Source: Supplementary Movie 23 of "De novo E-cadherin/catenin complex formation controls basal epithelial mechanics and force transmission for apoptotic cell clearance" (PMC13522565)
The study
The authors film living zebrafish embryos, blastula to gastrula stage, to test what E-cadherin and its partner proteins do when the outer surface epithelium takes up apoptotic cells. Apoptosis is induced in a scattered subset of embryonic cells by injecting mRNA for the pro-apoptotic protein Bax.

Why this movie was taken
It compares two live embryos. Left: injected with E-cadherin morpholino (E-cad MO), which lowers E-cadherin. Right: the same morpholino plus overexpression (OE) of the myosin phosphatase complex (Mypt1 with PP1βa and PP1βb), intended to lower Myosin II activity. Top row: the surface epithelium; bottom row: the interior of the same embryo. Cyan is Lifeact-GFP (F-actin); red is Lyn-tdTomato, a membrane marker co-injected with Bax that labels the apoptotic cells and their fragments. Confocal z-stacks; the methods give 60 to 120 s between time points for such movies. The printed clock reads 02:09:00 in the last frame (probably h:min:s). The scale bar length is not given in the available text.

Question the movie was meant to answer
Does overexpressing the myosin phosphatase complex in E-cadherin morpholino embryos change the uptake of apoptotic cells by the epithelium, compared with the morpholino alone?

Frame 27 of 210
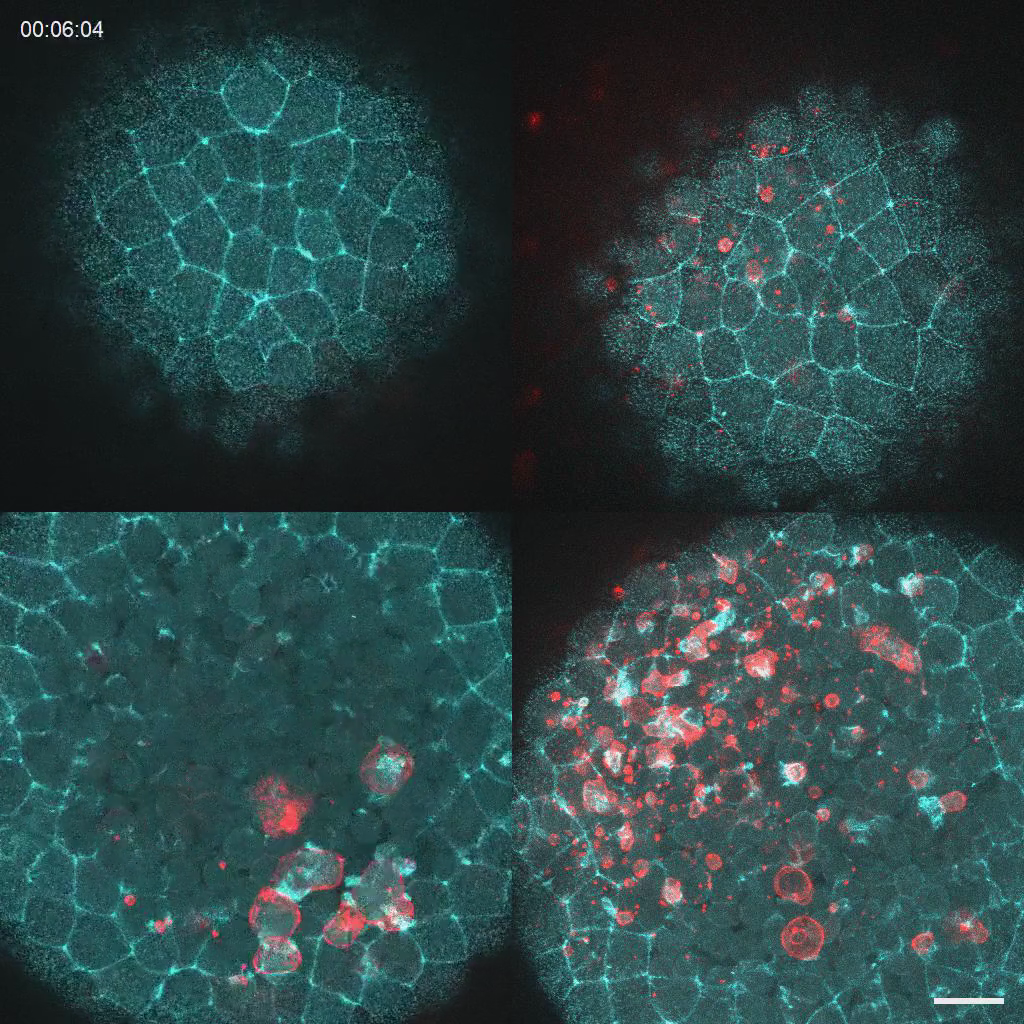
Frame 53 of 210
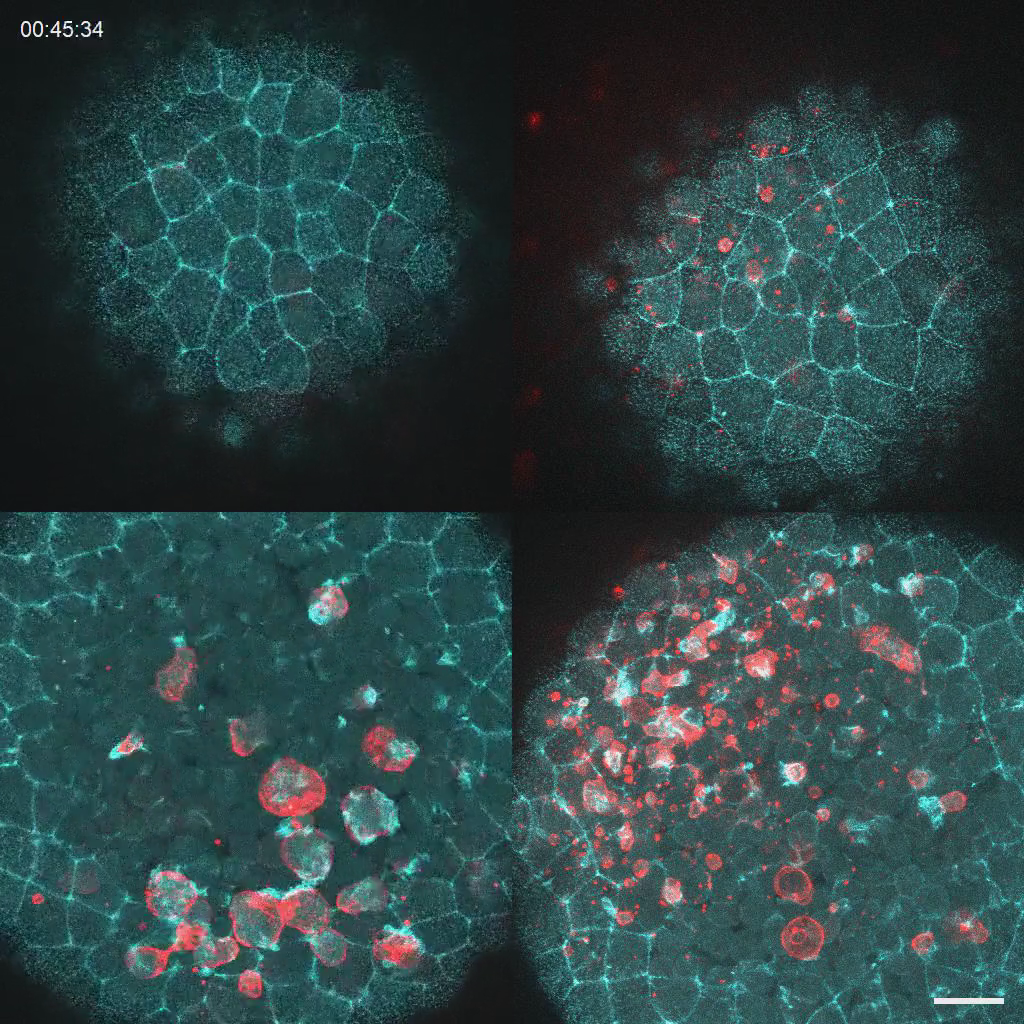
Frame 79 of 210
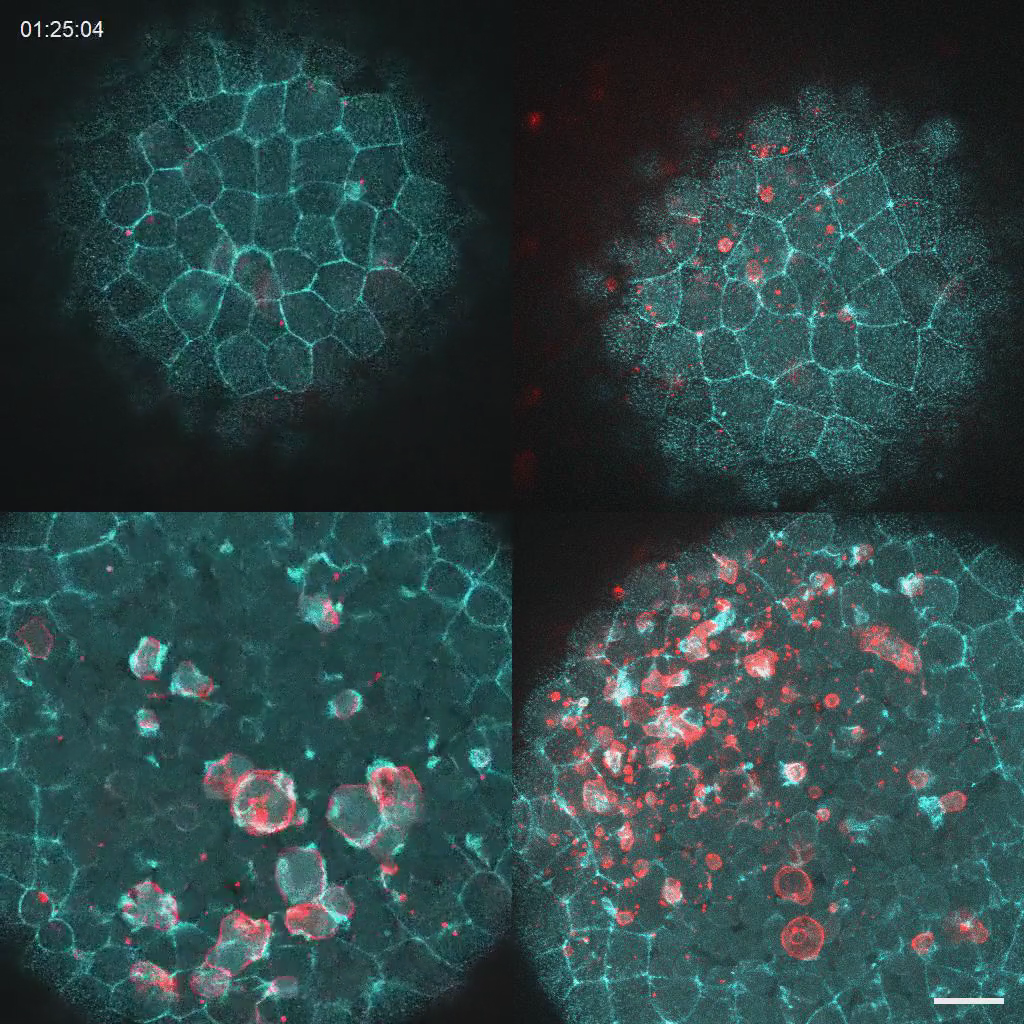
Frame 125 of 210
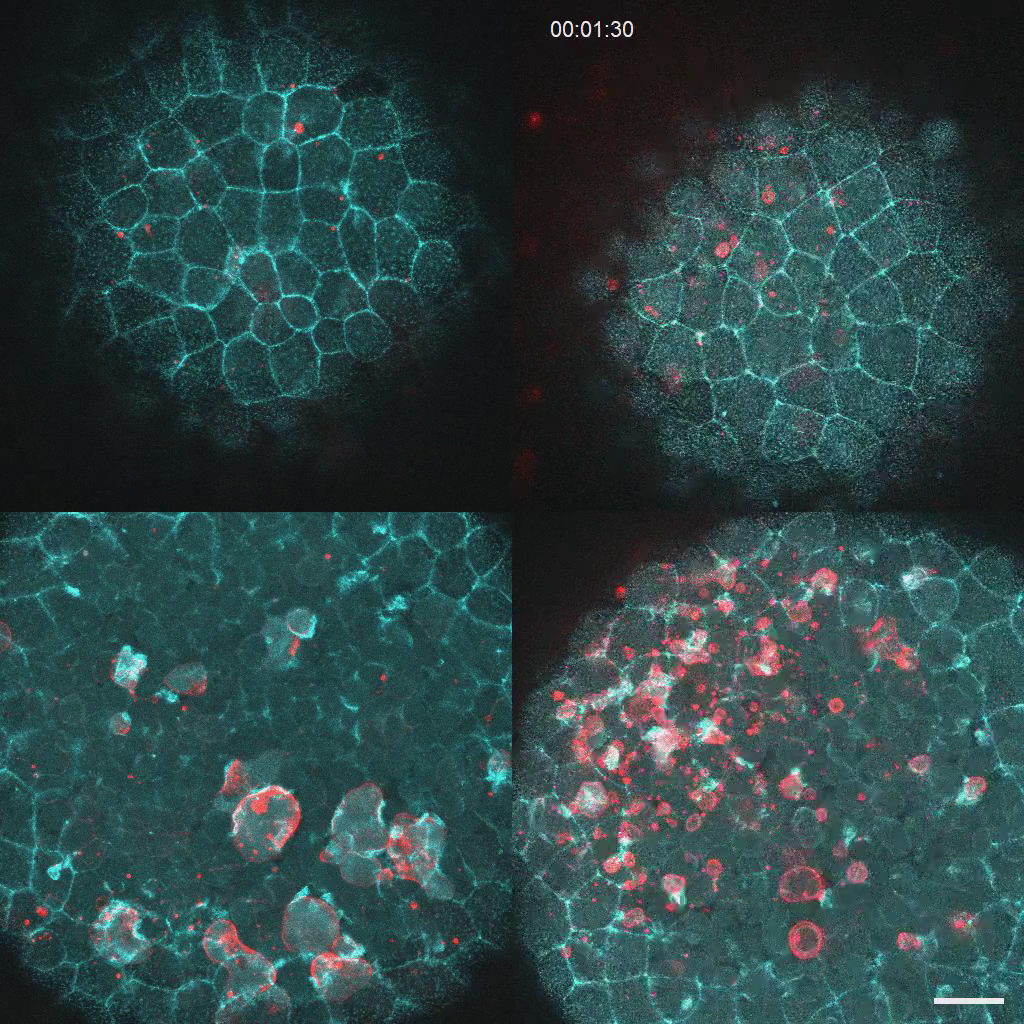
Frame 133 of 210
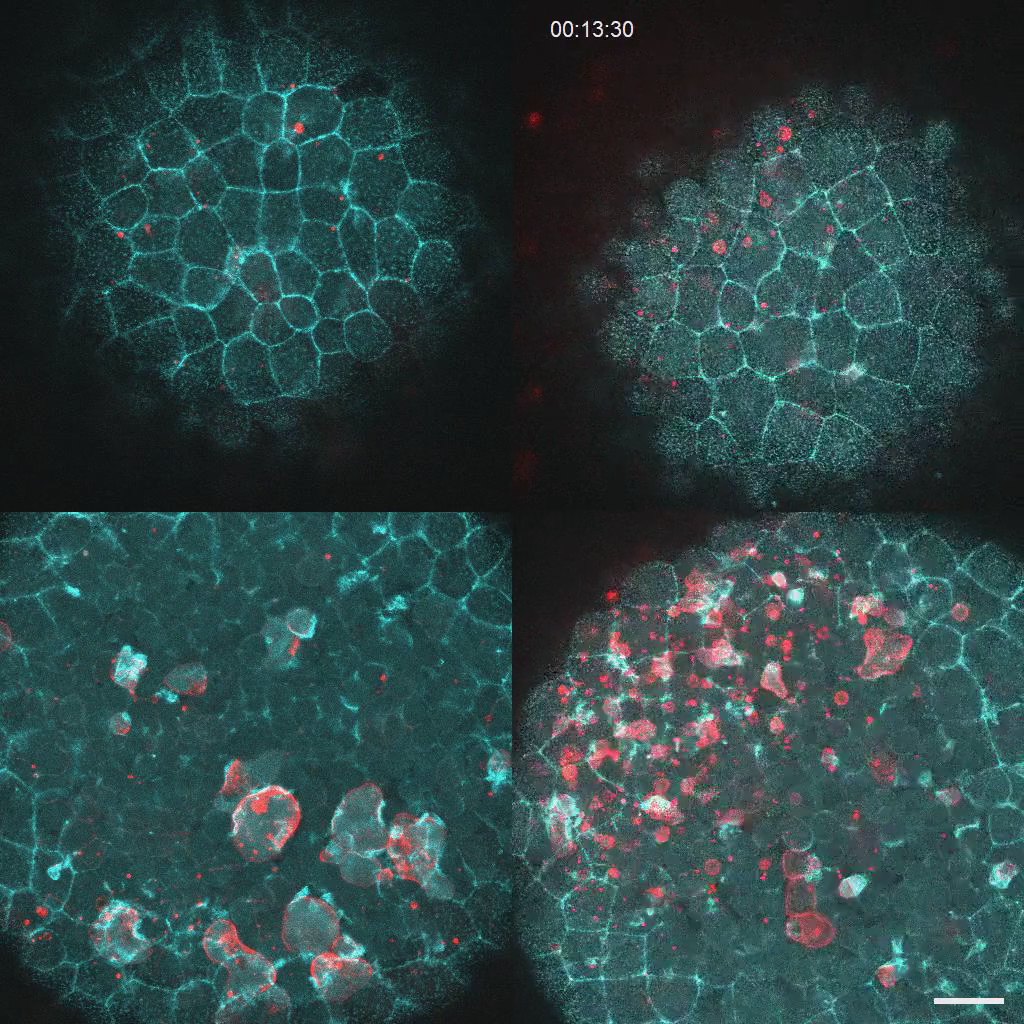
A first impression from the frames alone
The long-lived actin arc sits above a large, still-whole clone cell, as a phagocytic cup stalled on an oversized target might. Seen: a thick Lifeact arc with diffuse Lyn-tdTomato beneath it lasts about an hour in the epithelium without forming rounded cargo. If the two planes are registered in x and y, as planes of one z-stack should be, the arc overlies the large Lyn-positive cell that stays whole in the interior. The one good uptake candidate, by contrast, overlies a small, shrinking isolated clone cell. Known: phagocytosis generally becomes harder as targets get larger. Inference: sparse uptake in this embryo may partly reflect targets that have not fragmented, so the sheet engages them but cannot close around them. That would be a target-size limit rather than a cup defect caused by low E-cadherin.

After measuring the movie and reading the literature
Long-lived actin arc lies beside the big cell
In one fish embryo low in E-cadherin, one actin arc lasting about an hour forms in the surface layer above dying cells, but it is centred over a smaller neighbour rather than the big intact cell, and the source paper already shows stalled engulfment cups and evidence against target size as the whole cause.

Tests that could decide this cannot be run on the file: no x-z reslice, no epithelium-only reporter, no Myosin II channel. A census of other clone cells was not done. Supp. Fig. 7D,E, which quantifies this experiment, was not opened and no calls remain.

The surface layer of the early zebrafish embryo swallows dying cells from below. In the morpholino-only embryo the first reader saw an hour-long actin arc, placed it over a large unbroken clone cell, and suggested that the sheet had met a target too big to close around.

The arc (one, in one embryo) is real. Actin there rises at frame 62 and stays at or above the 99.5th percentile of random positions in 11 of 11 sampled frames, about 62 minutes, until recording ends. Frames after 103 are a still; the planes are registered to about one pixel.

The placement is wrong in what matters. The arc centroid is outside the big cell in 42 of 42 frames, a median 28 um from its centre, and a median 6 um from a smaller clone cell touching it. That track is hand-read and the search window was set around the arc. Where segmentation works, 0-31% of arc pixels lie in the big cell, so the arc abuts its edge. What overlies the big cell is a separate red haze. The big cell stays whole and, at about 40 um, is wider than an epithelial cell.

The size-limit account, as a replacement for a cup defect, conflicts with the paper's text: late E-cadherin blockade stops uptake of targets up to 8 um, synthetic targets are taken up poorly by morphants, and morphant-donor dying cells are cleared by wild-type hosts. My own size comparison does not help that case: in MOESM10 the single stalled target (about 14-16 by 18-21 um) was larger than clean control rings (about 12-14 by 14-15 um).

Stalled morphant cups are already shown with an epithelium-only reporter, with prolonged Myosin II at target contacts. This arc is most simply another example; that is inference. Against it, red specks appear in the arc late and the target's red part shrinks, so partial uptake is possible. Junctional contraction is a real rival: cells near the big cell are smaller than the rest in 6 of 6 frames, though already so before the arc.

What survives is an untested question, whether size matters in addition; the peer-review file hints at it. I score the finding as already in the source paper.

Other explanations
1) Junctional thickening or contraction of epithelial cells above dying cells, no cup: about 20%. For: arc follows a border; the paper reports apical shrinkage over Bax+ cells in morphants (Supp. Fig. 6A,B); cells near the big cell have a smaller median area than the rest in 6 of 6 sampled frames (76-91% of it; 2-5 cells each). Against: that difference is already there before the arc (frame 42: 76%) and shows no trend.
2) Actin of the dying cell itself reaching the plane: about 8%. For: ubiquitous Lifeact, actin-rich clone cells, red accompanying the arc. Not separable here.
3) Target-size limit instead of a cup defect (first reader): about 5% as main cause. For: the big cell is wider than an epithelial cell; morphants have larger targets and smaller phagosomes (Fig. 2E,G text); in MOESM10 the one stalled target measured about 14-16 by 18-21 um, larger than the clean control rings (about 12-14 by 14-15 um, one per frame in 3 frames, perhaps the same ring). Two larger control objects (12 x 28, 15 x 23 um) are irregular and may be merged. So my size measurement leans toward, not against, a size effect, with n = 1 stalled target. Against: the arc is not centred on the big cell; late DECMA-1 blocks uptake of targets up to 8 um (Fig. 3F); lipid-aggregate uptake falls in morphants; morphant-donor apoptotic cells are cleared normally by wild-type hosts (Fig. 4C,F; all text/legend).

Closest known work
PMC13522565 (the source; the only paper opened): reports stalled cups in E-cad morphants and tests size by late antibody block and synthetic targets. Same kind of embryo and behaviour; differs in an epithelium-only reporter. Left as new: nothing established; only the untested question of cup closure against target diameter. Search abstracts only, not opened: PMC4634337 (large-particle phagocytosis needs PI3K-linked Rac/Cdc42 inactivation, macrophage-type system) and PMC8585483 (actin 'teeth' and myosin-II 'jaw'). The authors' earlier paper, Hoijman 2021, was not found by search.

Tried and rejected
Automatic watershed of the two clone cells: merged them in frames 74-86, mis-split frames 66 and 102, and picked an unrelated object as the small cell from frame 74 on; replaced by a hand-read, non-blind track. Misregistration rejected. Frozen frames found before 24 and from 104 and excluded. Epithelial area as a contraction test: smaller near the big cell in 6 of 6 frames but already before the arc, few cells and imperfect outlines, so inconclusive. Size comparison in MOESM10: too few objects, leans toward a size effect. Not done: arc census, arcs without clone cells below, x-z reslice, scoring of MOESM9 and MOESM13.

